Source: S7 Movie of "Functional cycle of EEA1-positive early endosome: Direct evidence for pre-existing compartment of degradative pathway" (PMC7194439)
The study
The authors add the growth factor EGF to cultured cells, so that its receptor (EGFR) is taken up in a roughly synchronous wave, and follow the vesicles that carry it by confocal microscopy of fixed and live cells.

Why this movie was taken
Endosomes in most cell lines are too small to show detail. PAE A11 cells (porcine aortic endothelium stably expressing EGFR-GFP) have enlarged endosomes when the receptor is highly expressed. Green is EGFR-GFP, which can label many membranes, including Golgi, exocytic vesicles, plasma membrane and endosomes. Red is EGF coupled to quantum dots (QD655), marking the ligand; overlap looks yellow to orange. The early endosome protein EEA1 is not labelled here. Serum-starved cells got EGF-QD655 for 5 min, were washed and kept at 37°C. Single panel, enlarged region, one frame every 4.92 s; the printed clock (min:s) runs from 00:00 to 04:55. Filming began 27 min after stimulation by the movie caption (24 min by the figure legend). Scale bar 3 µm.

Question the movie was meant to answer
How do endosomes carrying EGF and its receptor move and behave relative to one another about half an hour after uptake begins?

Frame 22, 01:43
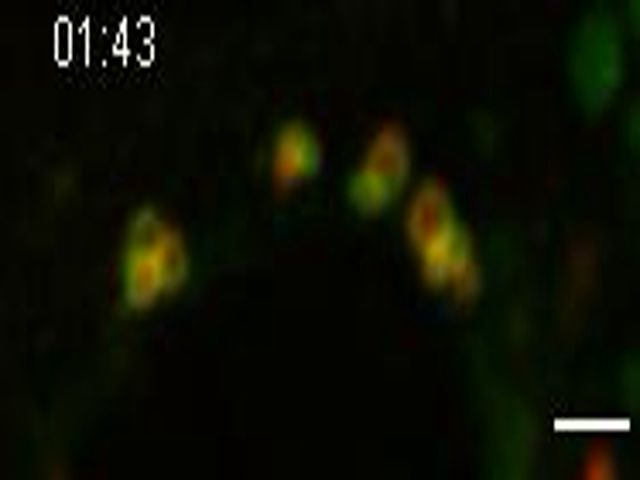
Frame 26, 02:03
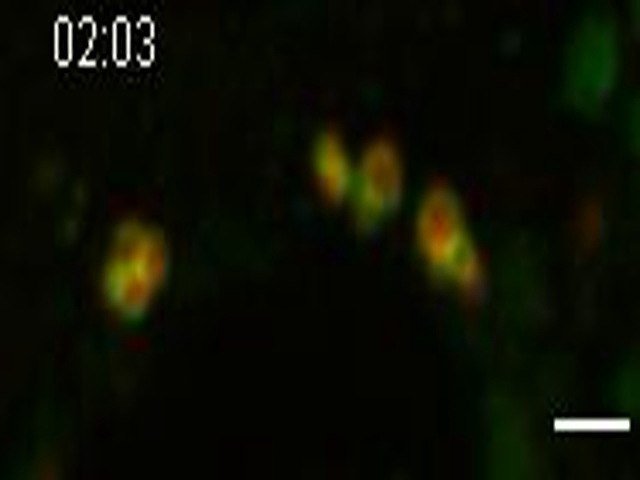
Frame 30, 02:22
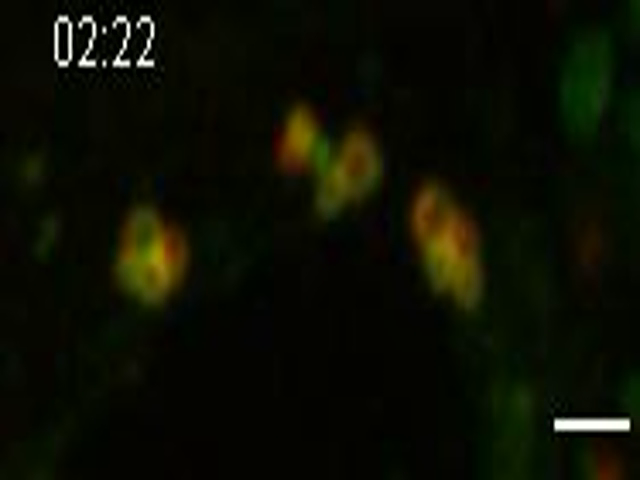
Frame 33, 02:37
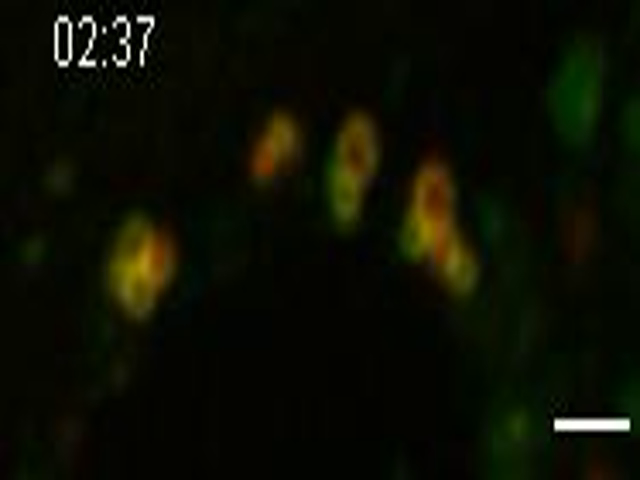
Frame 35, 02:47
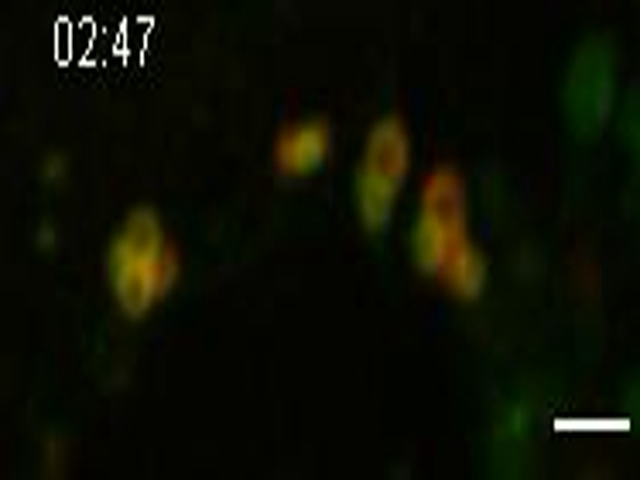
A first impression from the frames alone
An EGFR-positive, ligand-poor bridge joins two cargo-laden endosomes, stretches and disappears without visible fusion. Frames show the freed endosome returning. A thin EGFR-GFP link with little visible EGF-QD655 then joins it to the pair while all three bodies flex. The link lengthens, dims and is gone by 02:37. Ligand stays at the far side of one endosome and inside the pair's ring. Inference: this is a membrane tubule or a small wedged vesicle, perhaps an aborted or kiss-and-run encounter that could pass receptor membrane while excluding luminal or bulky cargo. Protein tethers would be invisible here, so a GFP-positive link implies membrane. Focus loss could mimic the break.

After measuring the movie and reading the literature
Brief receptor-rich link between two endosomes, then separation
In one contact in one cell, a strand rich in receptor and poor in growth factor lay between two cargo-carrying compartments and vanished as they moved apart without visibly merging; what the strand was is not known.

Two limits come first. This is one contact in one cell, and the tests that would identify the link (volume imaging, EM, bleaching, small-dye EGF) cannot be run on this movie.

About half an hour after EGF uptake, the freed endosome in S7 returns to a pair made of a ring-shaped endosome and a receptor-rich partner. A green, ligand-poor link lies between them from 01:58 to 02:32 and is gone at 02:37, while both bodies stay visible and apart. The same endosome's first contact, frames 7-12, shows no such link, so it is 1 of 2 contacts.

Images of the bodies when apart, pasted at the observed separations, explain the green of frames 25-27 as touching blurs; 28-30 are borderline. They do not explain frames 31-32, where the gap is 55 and 51 against medians of 15 and 9. The link is therefore firm in 2 of 8 contact frames. Its colour is greener than the composites, though barely in frames 28-29, and the colour null is biased low. Colour lag with motion is not seen; a local colour shift remains possible in frames 25-26.

The identity is inferred. A green-rich flank faced the partner just before contact, which favours a protrusion of the freed endosome. But that flank comes and goes at other times, and its measurement during contact can include the neighbour. A small wedged vesicle is a serious rival, since the link is a separate maximum in frame 30.

Receptor passage is neither shown nor excluded. Between frames 29 and 30 green shifts from the freed half to the pair half with little change in total green or in red, which is what passage would give. Yet the pair only regains its level of frames 22-23, and the freed endosome recovers its green-to-red ratio by frame 49 while alone, so focus or rotation suffices. Kiss-and-run would be too strong a name. Low ligand in the link may reflect bulky quantum dots.

The source paper largely anticipates this. Fig 7B prints these frames without comment; S5 arrows a receptor-positive tubule before coalescence; the Discussion describes failed approaches, parting, and later fusion with a protrusion free of active EGF/EGFR. Reversible endosome contacts are known elsewhere. What is left as new is that, in one event, a similar link ended in parting. Interest is modest.

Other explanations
1. Small EGFR-positive, ligand-poor vesicle wedged between the two that left the plane: about 30%. For: separate maximum in frame 30; dim green bodies and tails nearby in frames 45, 47 and 54-57. Against: green flank before contact, though variable.
2. True kiss-and-run with an open connection and receptor flow: about 10%. For: the 29-30 green shift; known elsewhere. Against: no net gain, reversible G/R, no continuity test.
3. Overlap or blur of close bodies: about 5% for the whole event. For: explains green intensity in frames 25-27 and may explain 28-30. Against: frames 31-32.
4. Colour shift or compression: about 5%. For: local shift of the same sign in the right cluster in frames 20-26. Against: no motion dependence; link also printed in Fig 7B.
Focus loss could hide the link under any of these; the parting itself is seen because both bodies stay in view. Low ligand in the link could reflect bulky quantum dots; untested here.

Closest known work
Nearest: PMC7194439 (source, opened): same cells, labels and strand; its strand ends in fusion (S5), here in parting. What is left as new is only that outcome, in one event, already visible in Fig 7B.
PMC10397212 (opened, passages): lattice light-sheet kiss-and-run, collisions and fusions of APPL1/EEA1 endosomes; same reversible contact, no EGFR strand in passages read.
PMC9359993 (opened, passages): FERARI kiss-and-run of Rab5/Rab11 vesicles with SNX1 endosomes and cargo flow; different compartments, transfer shown.
PMC8186482 (opened, passages): EM of tethers, hourglass profiles and pores between late endocytic organelles; continuity evidence lacking here.
PMC5546484 (opened, passages): EGF-QD; notes QD-transferrin recycling is blocked, probably by poor packing in narrow tubules.
PMC4868738 (opened, passages): EGF-QD in PAE A11 cells; no such strand in passages read.

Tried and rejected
Blur-overlap composites: reject blur only for frames 31-32. Channel lag: no motion dependence, but local shift remains possible in frames 25-26. Receptor transfer: inconclusive, with one green shift for it (frames 29-30) and a recovering G/R against it. Pre-existing cap: variable and contaminated by the neighbour during contact. Repeated frames and whole-field focus jump: not found. S4, S6, S8: label unsuitable. Literature searches found no report of a ligand-poor EGFR link breaking without fusion; weak evidence of absence.

